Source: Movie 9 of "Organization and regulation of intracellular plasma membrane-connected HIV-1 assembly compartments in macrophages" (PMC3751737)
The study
The authors use membrane dyes, fluorescent probes and live imaging to study the organisation and dynamics of the internal membrane compartments where HIV-1 assembles in human monocyte-derived macrophages. They call these intracellular plasma membrane-connected compartments (IPMCs). They also test the role of the actin cytoskeleton.

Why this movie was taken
It is one of the live recordings of the HIV-1 structural protein Gag in these cells, with no actin drug mentioned. Cultured macrophages were nucleofected to express Gag fused to GFP (green) and imaged about 24 h later by spinning disc confocal microscopy with a 60x objective. The green signal reports where Gag-GFP is; no other marker is described for this movie. Single panel. The caption places the Gag-GFP in an IPMC; the cell outline is not marked in the frames. The printed clock runs from 0 to about 36 min 55 s over 110 frames (about 20 s per frame, although the caption states 6 frames per minute). The X and Y axis arrows are each labelled 14 µm.

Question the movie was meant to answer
Where is Gag-GFP within the macrophage, and how does its distribution behave over time?

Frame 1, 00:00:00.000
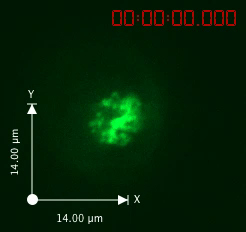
Gag, the structural protein that drives HIV-1 assembly, has collected in this macrophage in one large, lobed compartment, with little elsewhere. Gag is made in the cytosol. From other work, its myristoylated matrix domain then binds PI(4,5)P2 on the inner leaflet of the plasma membrane, where Gag multimerises, curves the membrane and buds away from the cytosol. In macrophages, much of this membrane is folded inward as IPMCs, networks of sacs and channels that remain continuous with the surface, so particles bud into an internal space. Gag alone can form virus-like particles, so the GFP signal could include cytosolic Gag, membrane-bound lattices and particles held in the lumen; this resolution cannot separate them.

About a day after nucleofection, the Gag-rich region is already established, roughly 8 µm across. Gag is densest along a branching, continuous band, with weaker clumps around it and Gag-poor gaps between, as expected of convoluted membrane rather than one smooth vacuole. The gaps could be cytoplasm, other organelles or lumen without particles. Very faint Gag signal fills a rounded area about 20 µm across, probably the cytosol of the whole cell; the compartment sits about 2 µm off its centre, a few micrometres from one margin. Out-of-focus glow contributes, but would centre on the compartment. Filming over about 37 minutes will test whether this compartment is static, remodels, or exchanges Gag-bearing pieces with the rest of the cell.

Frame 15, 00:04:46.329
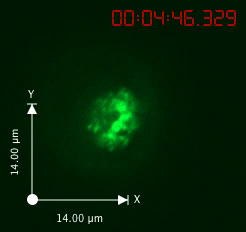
The Gag-bearing compartment is slowly remodelling while holding together as one body. The main Gag-dense band persists across these five minutes, but its upper part thins and separates into knots, the Gag-poor gap beneath it becomes sharper, and the compartment lengthens from roughly 8 to 9 µm. At its edge, the upper clump next to the central gap spreads and weakens, while the opposite side clump resolves into small puncta. No Gag-bearing piece visibly leaves or joins.

Shifts of about a micron over minutes are far slower than motor-driven vesicle transport, and suit a connected membrane network being flexed and refolded in place. Cortical actin probably contributes: in other work, IPMC membranes carry integrin-based adhesion complexes linked to actin. Membrane flow and pushing by neighbouring organelles could do the same. The band's lasting identity suggests Gag lattices or particles carried along with the membranes, rather than Gag rapidly redistributing. Part of the change could be the compartment tilting through the optical section.

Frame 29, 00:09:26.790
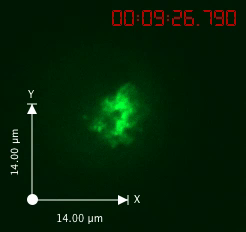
The compartment keeps refolding as one connected body, and its changes are partly reversible. The Gag-dense knots that had begun to separate run together again within about two minutes, so the band now arches around the central Gag-poor gap. That argues against the earlier thinning being fission, and fits membrane folds flexing, or moving in and out of the optical section.

The upper end draws out into a tapered lobe, while the lower end gradually dims and the band there shortens. The side puncta gather into a loose cluster joined to the main mass only by weak signal. Gag is probably being carried with the moving membrane; fresh assembly would more likely add signal than reshape it this way, though focus could explain the dimming.

A faint Gag punctum now lies 1–2 µm beyond that cluster, in the same place in the last two frames (9:07 and 9:27). It could be a detached piece or the tip of a thin connection; staying put for 20 seconds makes a passing particle less likely, but does not establish release.

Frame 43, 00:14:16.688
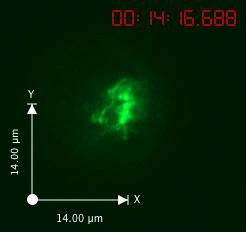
The compartment is reorganising its edge into thin, Gag-bearing strands while its core band stays intact. A straight strand between the side cluster and the upper part flashes into view at 9:47, is lost within 20 seconds, then returns and strengthens until it is roughly 3–4 µm long by 12:41. A minute later it looks beaded and broken, then a kinked line bridges most of the gap again. At 13:00 the whole compartment changes appearance for one frame and then recovers, so a brief focus shift alone can hide the strand. This favours a lasting membrane connection moving through the focal plane over true scission and refusion, though neither is excluded.

The strand could be a narrow tubule carrying Gag or particles, or a membrane sheet seen edge-on. Its straightness suggests tension, perhaps from actin or from neighbouring organelles. Meanwhile the broad lower lobe narrows to a short tail, and the upper clump opens into a fine, curved outline, so Gag-rich membrane is probably refolding there too. The whole compartment also moves about 1 µm toward its upper end.

The faint outlying punctum stays near the same place in nearly every frame, so it is not a passing particle; it shows no departure.

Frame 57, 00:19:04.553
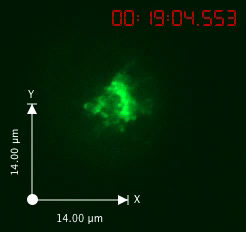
The Gag-bearing compartment first draws in its side cluster, then spreads it out again, showing that its membranes can reorganise substantially within minutes without breaking up. Between about 14:36 and 15:17 the cluster's outer edge moves almost 1 µm inward, and it stays there for about a minute. From 16:18 it moves back out by about 2 µm, ending more than 1 µm beyond its earlier position. The core band looks knotted only briefly, at 15:57, and is nearly continuous again 20 seconds later, so that was probably a change in the optical section; it then becomes a smooth arc. The straight strand gives way to a mesh of loops, supporting a lasting connection between cluster and core.

A ring about 1 µm across appears at the cluster's tip by 18:20 and is still there at 19:04. It forms just where the outlying punctum had sat, after a diffuse lobe of the cluster spread toward it, so the punctum was probably the tip of a thin extension of this arm rather than a released piece. The ring is probably a sac or folded tubule with Gag along its membrane around a Gag-poor lumen. Faint Gag also extends 2–3 µm beyond the upper end and spreads on the far side; these could be thin membrane extensions or parts entering focus.

Actin-linked pulling and relaxation could drive this. The region also drifts a little further toward its upper end. The lower tail shrinks to a faint, separate punctum, but its fate is unclear, so release is not established.

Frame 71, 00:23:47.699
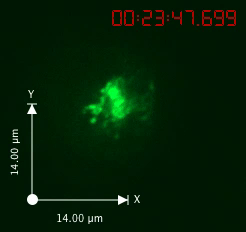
The compartment now shows two behaviours: its core tightens into a shorter, thicker mass, while faint Gag-bearing membrane reaches well beyond it. By 19:50 a thin strand leaves the lower core on the side opposite the cluster. Within about two minutes its far end continues into a curved line that rises around a Gag-poor area, roughly 5 µm from the core. The strand then fades, but parts of the arc remain.

The arc runs along the margin of the faint cytosolic haze, where that haze falls away steeply, so it is more likely the cell surface with some Gag on it than the wall of an inner vacuole, although no membrane marker confirms this. The strand may then be a narrow channel between core and surface: in other infected macrophages, tubules 150–200 nm wide and up to 5 µm long run from such compartments, some of them to the surface (PMC2743285). Membrane entering focus could still look like growth.

The side cluster loses its ring, compacts, then breaks into puncta beside a beaded link to the upper core. One bright punctum now sits about 2 µm from the cluster's nearest beads, so scission is possible, but earlier gaps closed again. The faint punctum below the core keeps reappearing nearby, suggesting it is tethered or confined.

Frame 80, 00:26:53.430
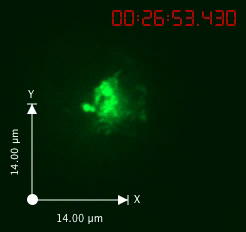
The compartment's side arm is folding up rather than shedding Gag. The bright punctum that looked detached is rejoined to the cluster by 24:28 as one branch of a fork, which weakens the case for scission. Over the next two minutes the fork's branches shorten and merge into a dense knob on a short stalk, with only a narrow, weak gap from the core. Its brightening probably reflects Gag-coated membrane or particles packing together, since new assembly need not collapse the branches. As the arm shortens, the beaded link to the upper core closes into a loop against the core by about 25:47, enclosing a Gag-poor gap about 1 µm long on the knob-facing side. It is probably a fold or sac with Gag along its walls.

At the upper end, a tapered spike about 1 µm long emerges by 24:49 and persists, with a very faint curved line beyond it leading toward the far arc. These may be parts of one thin membrane around the Gag-poor area, though continuity is not resolved. Core, arc and the nearby margin of the cytosolic haze all shift about 1 µm toward the knob's side, so the region probably moves as a unit, by cell movement or drift. The lower punctum blends into a diffuse fringe, giving no evidence of release.

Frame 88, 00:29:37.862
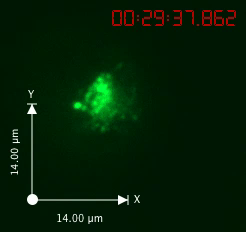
The compartment and its outlying parts move about 1 µm together toward the knob's side, continuing the earlier shift. The knob, core, lower fringe and remnants of the far arc all travel with little change in spacing, so the whole region is probably carried by cell movement or stage drift, rather than the knob being pulled out alone.

The upper spike behaves differently. It first lengthens into a thin strand as the core moves away; its base then fades, leaving a faint punctum about 1.5 µm beyond the core, almost where the spike's tip lay. This suggests a thin membrane extension stretched from a less mobile site, perhaps the cell surface, and either thinned below detection, out of focus or severed.

The core's upper edge resolves into small puncta, and the knob's stalk narrows to a dim bead. Gag therefore looks clustered along the membrane, as patches or groups of particles. The knob stays dense beside the core, so release is still not shown.

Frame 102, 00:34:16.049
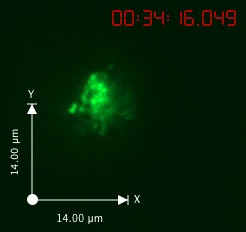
The compartment keeps its overall layout while the loop formed earlier on its knob-facing side first narrows and then reopens. The Gag-poor gap there is nearly filled between about 30:36 and 31:55, then widens again to about 1 µm by 33:15, and the upper end becomes a thin arch around a dimmer centre. A gap that almost closes and returns in the same place probably reflects one persistent fold flexing, or the optical section crossing it differently.

The knob dims and blurs by 31:55, then sharpens and brightens within 40 seconds. In other cells, single HIV-1 particles assemble over several minutes, about 9 minutes for 90% completion (PMC2766258), so this quick recovery fits Gag-coated membrane turning or refocusing better than new assembly. By 34:16 the knob has become a tilted rod about 1.5 µm long, with a dim punctum still between it and the core.

The region shifts almost another micron toward the knob's side. The upper punctum now follows and even closes slightly on the core, which weakens my earlier idea of a fixed anchor and makes full severing less likely. The far puncta fade into haze, but no piece is seen leaving.

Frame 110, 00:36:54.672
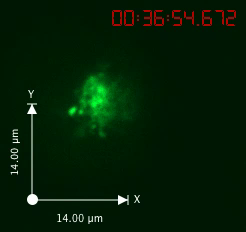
The compartment closes up its loops again while keeping the same overall layout. The gap on the core's knob-facing side narrows and partly fills, and the upper arch collapses by 35:35 into a small forked clump, then softens into a grainy lobe. Gag-coated folds are probably moving back together or leaving the optical section. The knob shortens from a rod to a compact oval, with the same punctum between it and the core. The region's steady shift toward the knob's side has nearly stopped.

The upper punctum holds its place until about 36, then blurs into faint haze, while the knob stays sharp and the lower tip becomes a clearer bead. Such uneven change suggests tilting or local folding more than bleaching or uniform defocus.

Over 37 minutes, Gag stays concentrated in one persistent compartment whose membranes continually remodel. Pieces separate and rejoin in view, and none is clearly released. Continuity with the surface and actin's role cannot be judged from Gag alone.

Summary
HIV-1 Gag is made in the cytosol, binds the inner leaflet of the plasma membrane, multimerises and buds. In macrophages, much of this membrane is folded inward as IPMCs, so particles can collect inside the cell. Here Gag was already concentrated in one lobed compartment about 8 µm across at 0:00, slightly off-centre in a rounded haze about 20 µm wide that is probably the cytosol, and it stayed concentrated there for 37 minutes.

The compartment refolded continually. Its core band separated into knots and re-merged by 9:27. A side cluster gained a strand-like link to the core by 14:17, then drew inward and moved out again by 19:05, forming a ringed tip where a faint outlying punctum had been. Faint Gag-bearing lines extended about 5 µm beyond the core by 23:48. The cluster compacted into a knob by 26:53, as its link to the core closed into a loop around a small gap. That gap narrowed near 31 minutes, reopened by 34:16 and partly closed by 36:55. The whole compartment moved about 2 µm toward its upper end between about 7 and 17 minutes, then about 3.5 µm toward the knob's side until about 34 minutes. The nearby margins of the haze moved too, so the cell or the stage probably moved.

Gag was probably carried by moving membrane, although focus changes contributed. The compartment's measured signal fell by about a third, probably from bleaching and defocus, so net Gag accumulation was not seen. Release was never clearly seen.

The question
The movie answers this partly. Within the optical section, Gag-GFP is concentrated in one convoluted compartment rather than spread through the cell (0:00), and it remains so at 36:55. Its distribution is persistent overall but locally dynamic: compare the band around a gap at 9:27, the branched cluster and far arc at 23:48, and the compact knob at 29:38. Fragments that look separate often rejoin, as between 23:48 and 26:53. The haze suggests the compartment lies inside the cell, nearer one margin.

The frames cannot show that the compartment is an IPMC, that it connects to the surface, or where the nucleus lies, and the haze gives only a rough cell edge. They also cannot separate cytosolic Gag, membrane lattices and finished particles, or test actin's role.

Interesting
1. The side cluster changes from loose puncta (9:27) through a branched form (23:48) to a dense knob (29:38) that lasts to the end. A Gag-coated arm may be collapsing, or particles may be packing into a sac. I am fairly sure of the compaction, but not of its cause. Fast z-stacks with a membrane dye, then correlative electron microscopy, would separate these.

2. A faint Gag-bearing arc encloses a Gag-poor area beside the core (23:48) and fades to haze by the end. It lies along the margin of the cytosolic haze, which favours the cell surface over a large vacuole's wall or an IPMC extension. My confidence in its identity is still low to moderate. A surface-applied, membrane-impermeant dye and a fluid-phase tracer would help.

3. Apparent breaks repeatedly close, suggesting thin connections that Gag coats sparsely. I am moderately confident, since focus shifts can mimic this, as a one-frame change at 13:00 shows. Photobleaching one lobe while imaging a membrane dye would test membrane continuity; Gag recovery alone would not, because cytosolic Gag could refill it and assembled Gag may not move. In other infected macrophages, Gag in dense compartments did not recover after bleaching (PMC3726685).

